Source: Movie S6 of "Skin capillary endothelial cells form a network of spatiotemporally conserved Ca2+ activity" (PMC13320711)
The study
The authors use two-photon microscopy to film calcium in the capillary plexus of palmoplantar skin in living, anaesthetised adult mice, return to the same cells later, and test what the gap junction protein Connexin 43 and ion channels do in this signalling.

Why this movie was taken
It tests a drug in control mice, which keep Connexin 43. Endothelial cells express the calcium sensor GCaMP6s (green, brighter when calcium rises) and H2B-mCherry in their nuclei (magenta). Top row: DMSO, the vehicle. Bottom row: nifedipine, an inhibitor of L-type voltage-gated calcium channels. Both were applied topically. Left: before treatment; right: the same region revisited 30 to 60 min after treatment. Each recording is 200 frames, 3.44 s apart (11 min 28 s), with a printed clock. The movie ends with maximum intensity projections of GCaMP6s over the recording, in a fire colour scale (Lo to Hi), which are not a time point. Scale bar 20 µm.

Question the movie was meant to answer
How does endothelial calcium activity in control mice compare before and after nifedipine, and before and after DMSO?

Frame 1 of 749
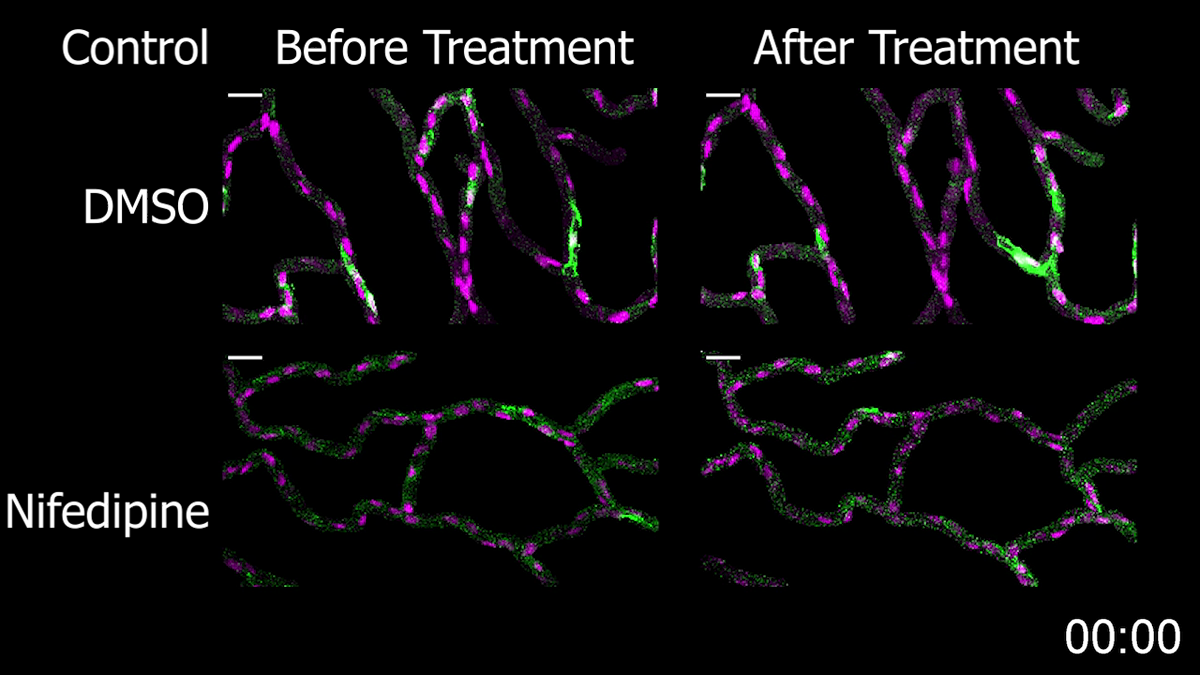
The capillary plexus of the skin is a network of narrow tubes, each walled by thin, flattened endothelial cells joined end to end and side to side. H2B-mCherry nuclei are strung along every segment, and their matching arrangement before and after treatment shows that largely the same cells were revisited. GCaMP6s reports each cell's cytosolic calcium. In endothelium generally, calcium rises by release from the endoplasmic reticulum and entry through membrane channels, and can influence nitric oxide production, junctions and blood flow. Connexin 43, intact here, can couple neighbours by passing ions and small messengers. Nifedipine tests whether L-type channels sustain this activity, while DMSO controls for vehicle and time. Because the drug is topical, it could also act on mural cells or arteriolar muscle and reach the endothelium indirectly through altered flow.

At time zero calcium is mosaic: a few cells are high while most of their neighbours stay near baseline. Before DMSO, high cells lie in several segments; afterwards, one beside a branch point is bright along much of its length, with another further up the adjoining vessel. The nifedipine region has only a few bright patches both before and after, and was already dimmer before the drug. One instant cannot separate brief spikes from sustained elevation, so no drug effect can be judged yet.

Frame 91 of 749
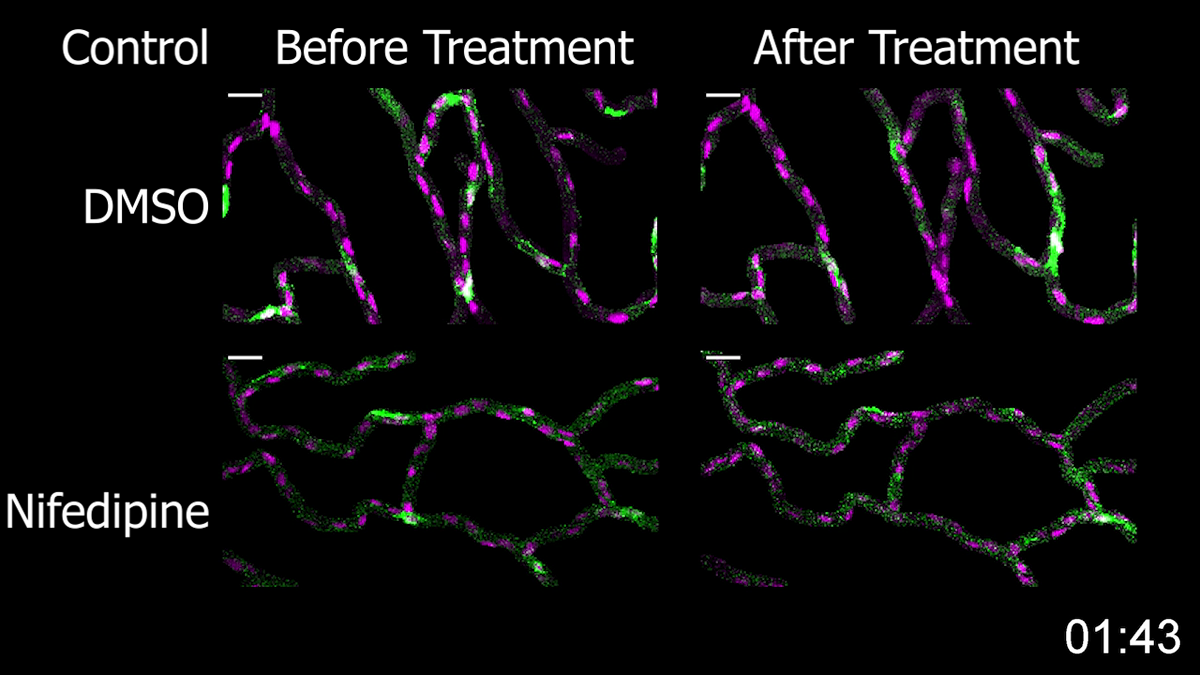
Single endothelial cells are firing calcium transients on their own schedules, so the mosaic reshuffles within seconds while the vessels and nuclei stay put. Durations differ: before DMSO, a cell at the base of the central loop is high at 00:17 and dim by 00:34, whereas a cell in the segment below stays raised for much of the interval. At the lower convergence, one cell is high at 00:48, low at 01:08 and 01:26, and high again at 01:43, so cells can fire repeatedly, probably by releasing and refilling internal stores.

Near the right-hand branch point, activity fades in one cell before neighbours across the junction rise. After DMSO, the large bright cell there stays high through 00:48, then falls as the adjoining vessel brightens. Connexin 43 coupling could link these neighbours, but independent firing is also possible.

After nifedipine, cells near the right-hand junction still fire, around 00:34–00:48 and again at 01:43. L-type channels therefore do not seem essential for every event, assuming effective block; a change in frequency remains possible.

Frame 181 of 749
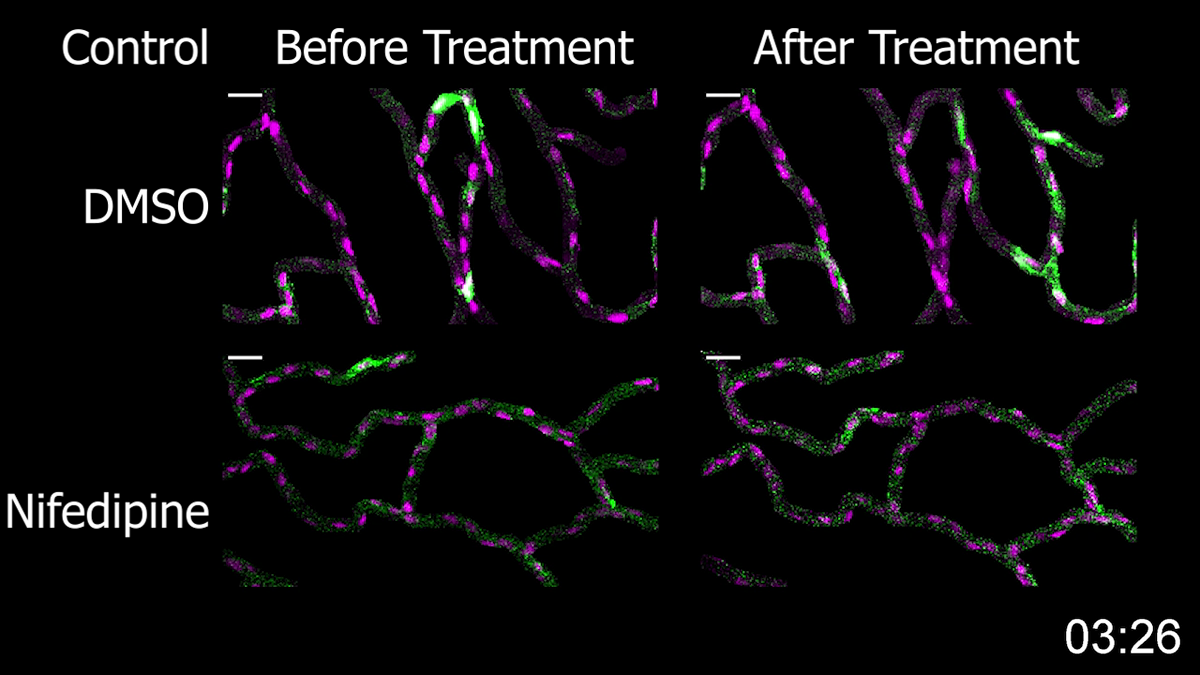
Calcium activity is passing among a small set of cells around the right-hand branch point after DMSO. The vessel above the junction is high through 01:56. Cells on the other limbs brighten by 02:17, and the cell just below stays high to 03:05 while the first vessel fades. The side-branch cell then lights along its whole length by 02:45. By 03:26 its far end has dimmed but the part around its nucleus is still high, so calcium falls first in the thin process and last at the cell body. The stretch between it and the junction is comparatively dim, so this looks less like a continuous wave than separate firing, although weak Connexin 43 coupling could still bias the timing. Before DMSO, the loop apex dims around 02:52 and is bright again by 03:26, another repeat firing.

Before nifedipine, the upper vessel, the right-hand branch and the cross-link all take turns firing. After it, cells beside the upper-left junction still flare repeatedly, with one bout from about 02:07 to 02:40, and a neighbour rises by 03:26. These flares are about as tall and as extended as the one at this site before the drug, though the recording after the drug is shown brighter and noisier, so heights should not be compared closely. Store release could sustain them without L-type entry.

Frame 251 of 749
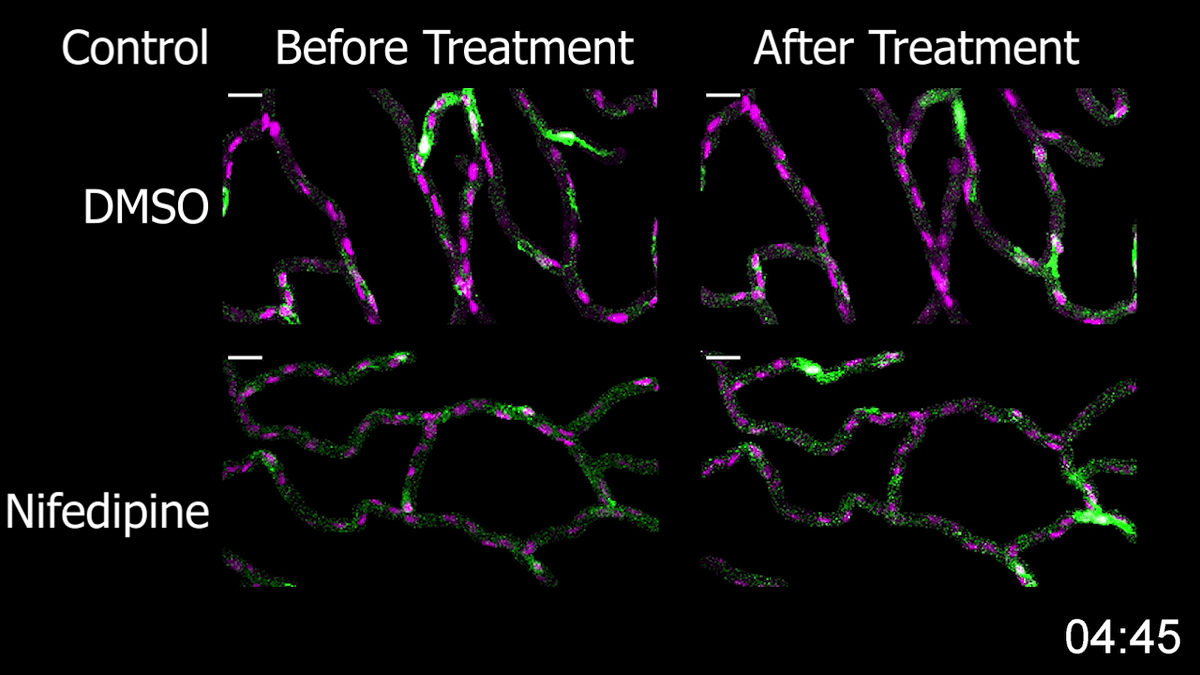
After nifedipine, endothelial cells can still mount large, long calcium rises. A cell in the uppermost vessel, nearly quiet at 03:26, is high by 03:29 and stays at an almost constant level to 04:45, far longer than a brief spike. Such a plateau usually needs continued entry from outside as well as store release, so other routes, perhaps store-operated or TRP channels, probably supply it if the block is effective. The right-hand junction fires at 03:40, subsides, then flares more strongly by 04:42.

In the cross-link, calcium is high midway along at 04:21, then at its lower end at 04:31, and gone by 04:45. This could be spread within a cell, a Connexin 43-assisted handoff, or separate firing. The cross-link also fires before the drug.

After DMSO, the cell beside the branch point holds high to about 04:35, then fades as cells across the junction rise from 04:38, repeating the earlier alternation. In the loop, the apex rises from about 04:21 and the right shoulder at 04:35, so a part of the plexus that had been mostly low joins in. Before DMSO, the loop apex stays active.

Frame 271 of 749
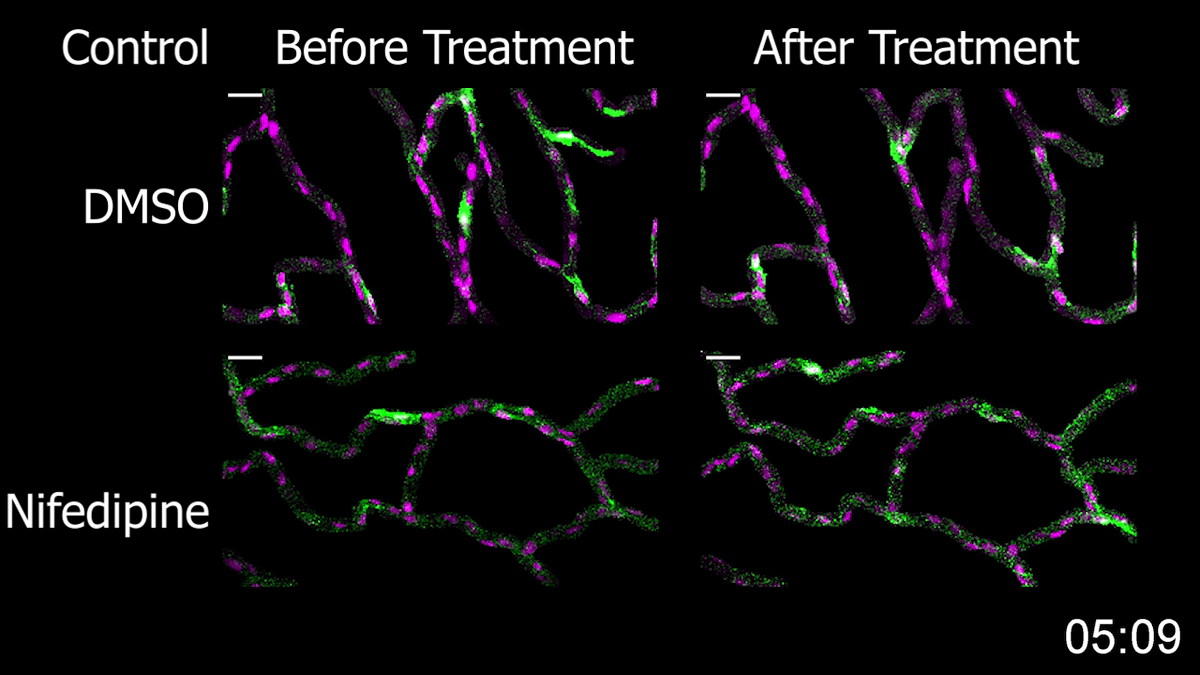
Calcium is moving on to new endothelial cells while a few stay raised, so the network keeps its overall activity as individual cells turn over. Before DMSO, the loop's left shoulder is high until 04:55 and fades by 05:02, just as a cell in the inner vessel starts a rise that builds over several seconds. The side-branch cell stays high throughout, so brief and sustained signals coexist in one plexus.

Before nifedipine, calcium rises along the bend of the upper vessel by 04:52, then concentrates beside the cross-link junction and holds to 05:09 without obviously crossing it. This fits spread within one long cell or a short handoff that stops there. The far left bend of the same vessel brightens at the same moment although the stretch between them stays low, so the shared timing need not mean direct spread.

After nifedipine, the uppermost-vessel plateau lasts about 85 s, falls to roughly a third of its height by 04:59, and is high again from 05:02. That dip and rebound probably reflect clearance followed by a fresh release, so this is not one unbroken rise. The right-hand junction stays high for some 20 s before subsiding, and the lower branch also fades by 05:06. These decays probably reflect calcium pumping after release or entry wanes, and are not evidence of progressive block.

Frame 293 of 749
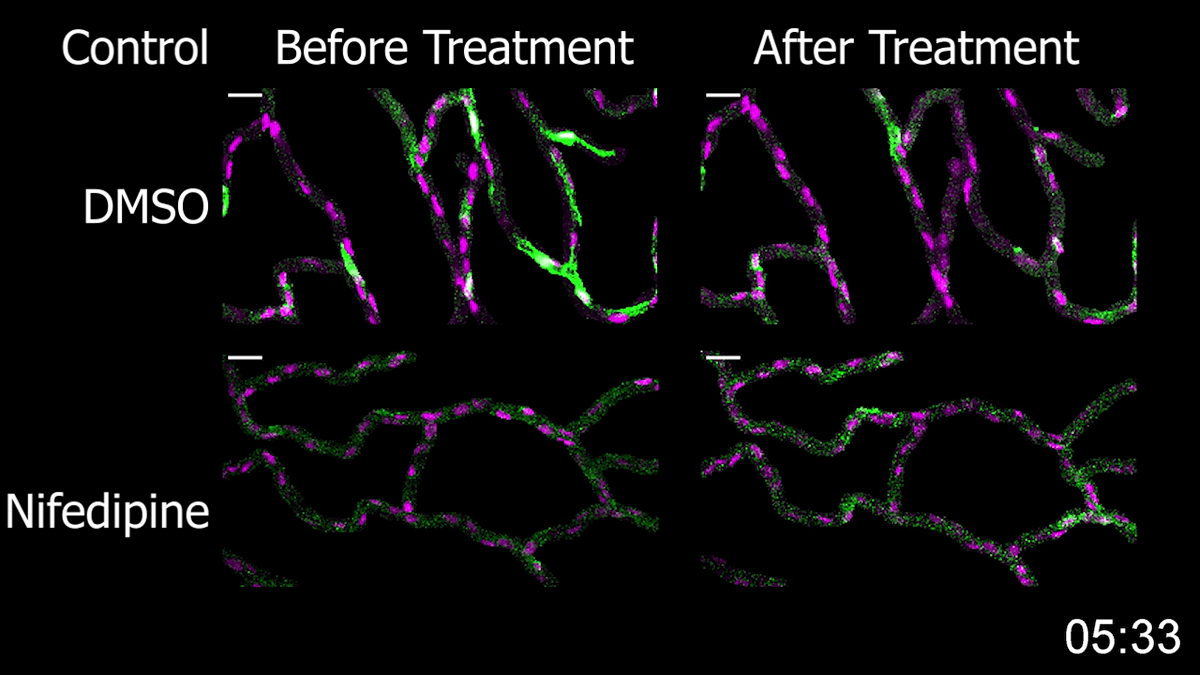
Before DMSO, endothelial cells around the right-hand branch point fire as a cluster, the clearest multicellular event so far. The cell below the junction subsides by 05:16. Calcium then starts to rise in the left limb at 05:19, is high there, below the junction and further along the lower vessel by 05:23, and reaches the upper vessel by 05:30. By 05:33 the cells meeting at the junction are bright. This staggered recruitment fits messenger spread through Connexin 43, but a shared stimulus such as a flow change could also do it, and a dimmer stretch separates the upper vessel. In the inner vessel, one cell fades as the next one down rises at 05:16, while the side-branch cell stays high.

Before nifedipine, the cell beside the cross-link decays and the plexus is almost quiet by 05:33. After it, the second burst of the uppermost-vessel cell ends by about 05:19, yet a cell near the cross-link flares at 05:30. Lulls thus occur without drug, so a short quiet spell cannot be read as block.

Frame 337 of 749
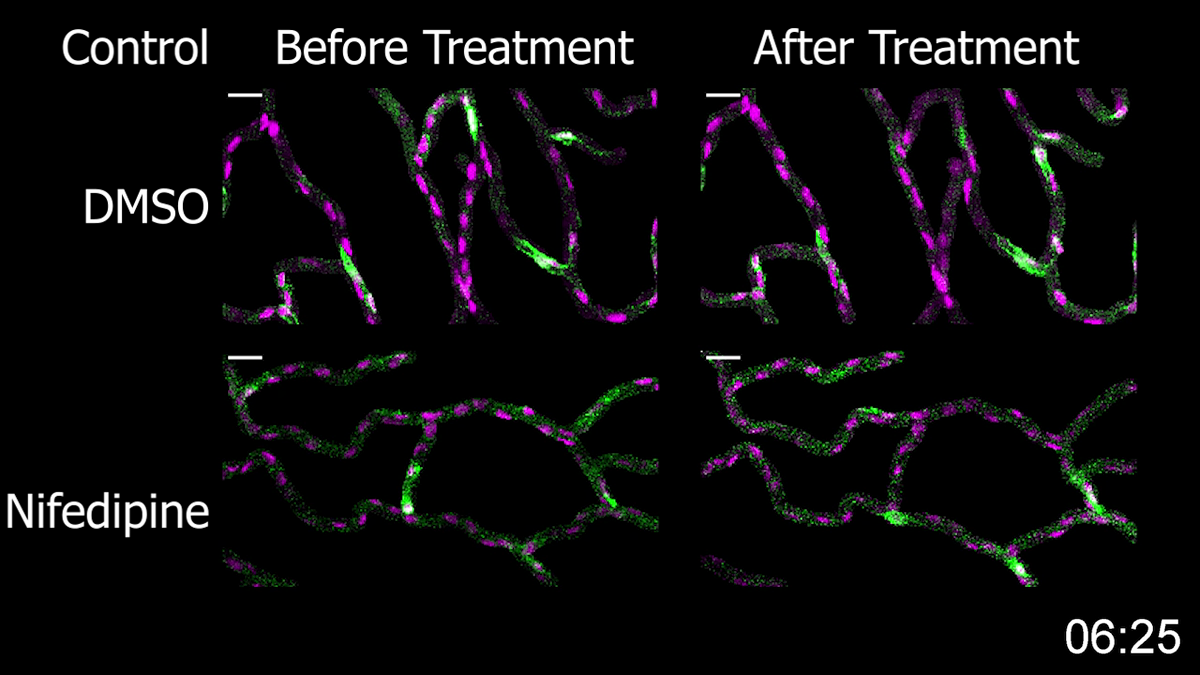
Before DMSO, the cluster around the right-hand branch point breaks up cell by cell. The upper vessel's signal becomes confined to the stretch beside the junction at 05:44, then decays, and the lower vessel is dim by 06:04. The left-limb cell dips at 05:57 but is high again from 06:04 while its neighbours stay low. Being part of a cluster therefore does not lock these cells to a shared rhythm: Connexin 43 may help recruit them, but each probably has its own release and recovery kinetics. The side-branch cell's long plateau shrinks by 06:25. After DMSO, the same left limb rises from 06:14.

Before nifedipine, calcium steps down the cross-link: the upper stretch is raised at 06:08–06:14, the middle at 06:18, and the lower end by 06:25, a pace of roughly 2–3 µm/s that resembles the post-drug sequence at 04:21–04:31, so that pattern is not created by the drug. After nifedipine, activity leaves the right-hand junction itself by about 05:57 and shifts to the vessel just above it, which stays high through 06:25, when the foot of the cross-link and the lower branch are high too. L-type entry thus seems dispensable for activity at several sites, if the block is effective.

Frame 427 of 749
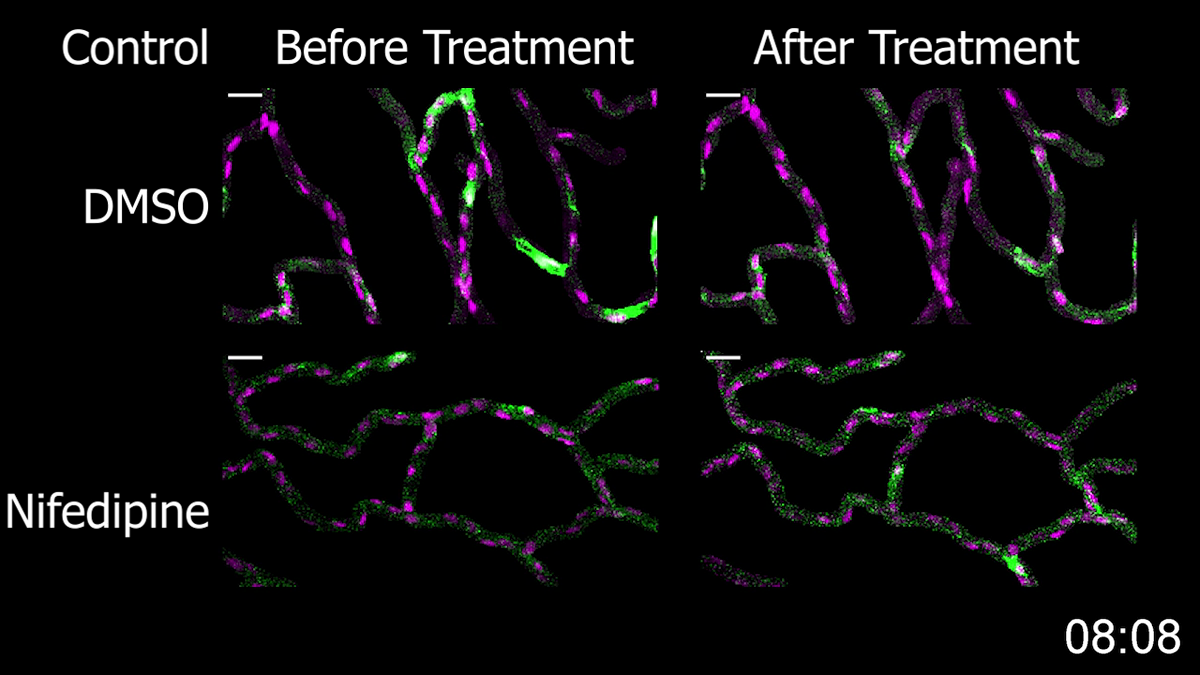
Endothelial cells keep firing in partly shared bouts. Before DMSO, the loop's right shoulder holds high to 07:13, the apex and left shoulder join by 07:34, and the right side is fading by 08:08, so activity shifts around the loop over about a minute. That is slow for a simple calcium wave; delayed recruitment through Connexin 43 or separate slow rises could explain it. Around the right-hand branch point, the left-limb cell falls quiet by 06:42, then is strongly high again at 08:08 together with the lower vessel, while the upper vessel stays dim. Cluster membership thus varies between bouts.

After DMSO, left limb and upper vessel are high together across the junction at 06:42–06:59, so the alternation I described earlier is not a fixed rule. The upper vessel fades first.

Before nifedipine, the cross-link sequence finishes: its lower end stays high and the cell at its foot joins by 06:39, then both fade by 06:52. This stepwise advance across neighbouring cells is the most convincing handoff so far, though it stops at the foot.

After nifedipine, the vessel above the right-hand junction subsides by about 06:49, the lower cross-link fires at 07:10–07:27, the upper vessel near it flares at 07:34, and the lower branch fires again at 08:08 after a lull. Cells can therefore still recover and refire, again arguing against an absolute L-type requirement if block is effective.

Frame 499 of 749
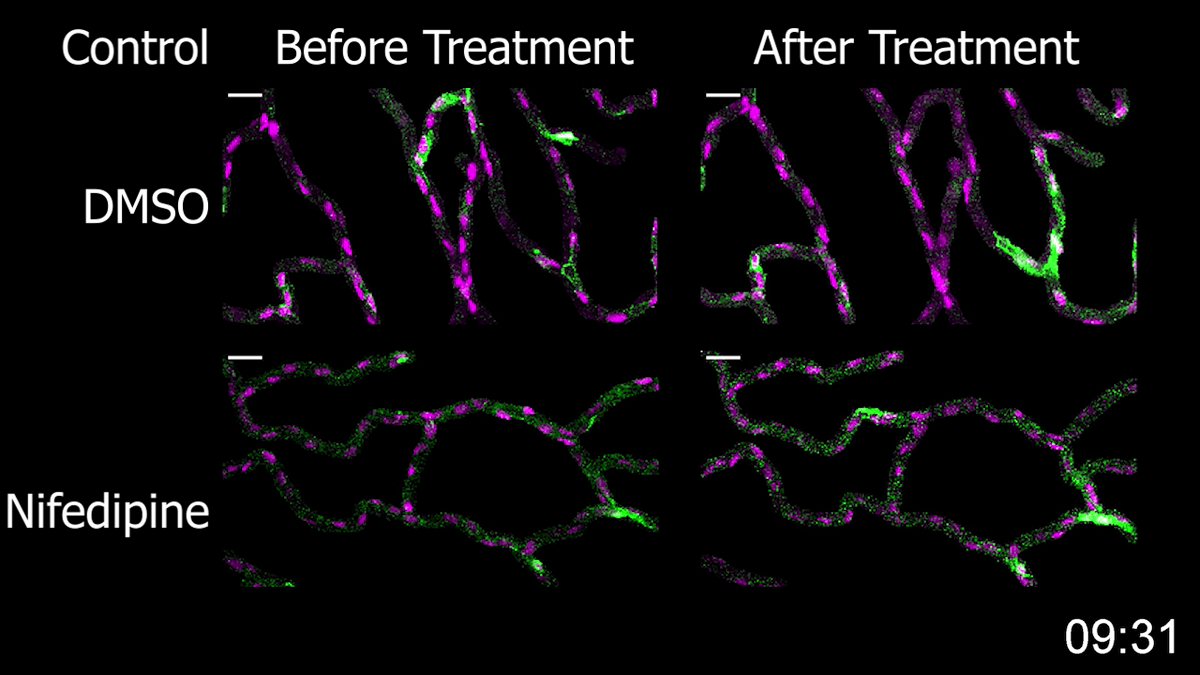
Before DMSO, high calcium passes from limb to limb at the right-hand branch point. The left-limb cell holds a plateau to about 08:49 and the cell below the junction joins only briefly at 08:22. By 09:03 the left limb has dimmed and the upper vessel is high down to the junction; its signal then shrinks toward the junction and is nearly gone by 09:31. Connexin 43 could aid this handoff, but its slowness also allows independent firing. The side-branch cell, quiet since its long plateau ended before 06:49, flares again at 09:31, so the same cell can produce either a plateau or a short transient.

After DMSO, the same junction builds to shared activity: the upper vessel is high beside it by 09:17, and the left limb joins by 09:31.

The right-hand junction of the nifedipine region is strongly active both before and after the drug. After it, the upper-vessel cell near the cross-link peaks around 08:49, wanes, and is high again at 09:31, and the lower branch fires in a run of closely spaced rises from 08:32 to 09:03. Active sites thus seem to persist across sessions, including under nifedipine, though frequency still needs counting.

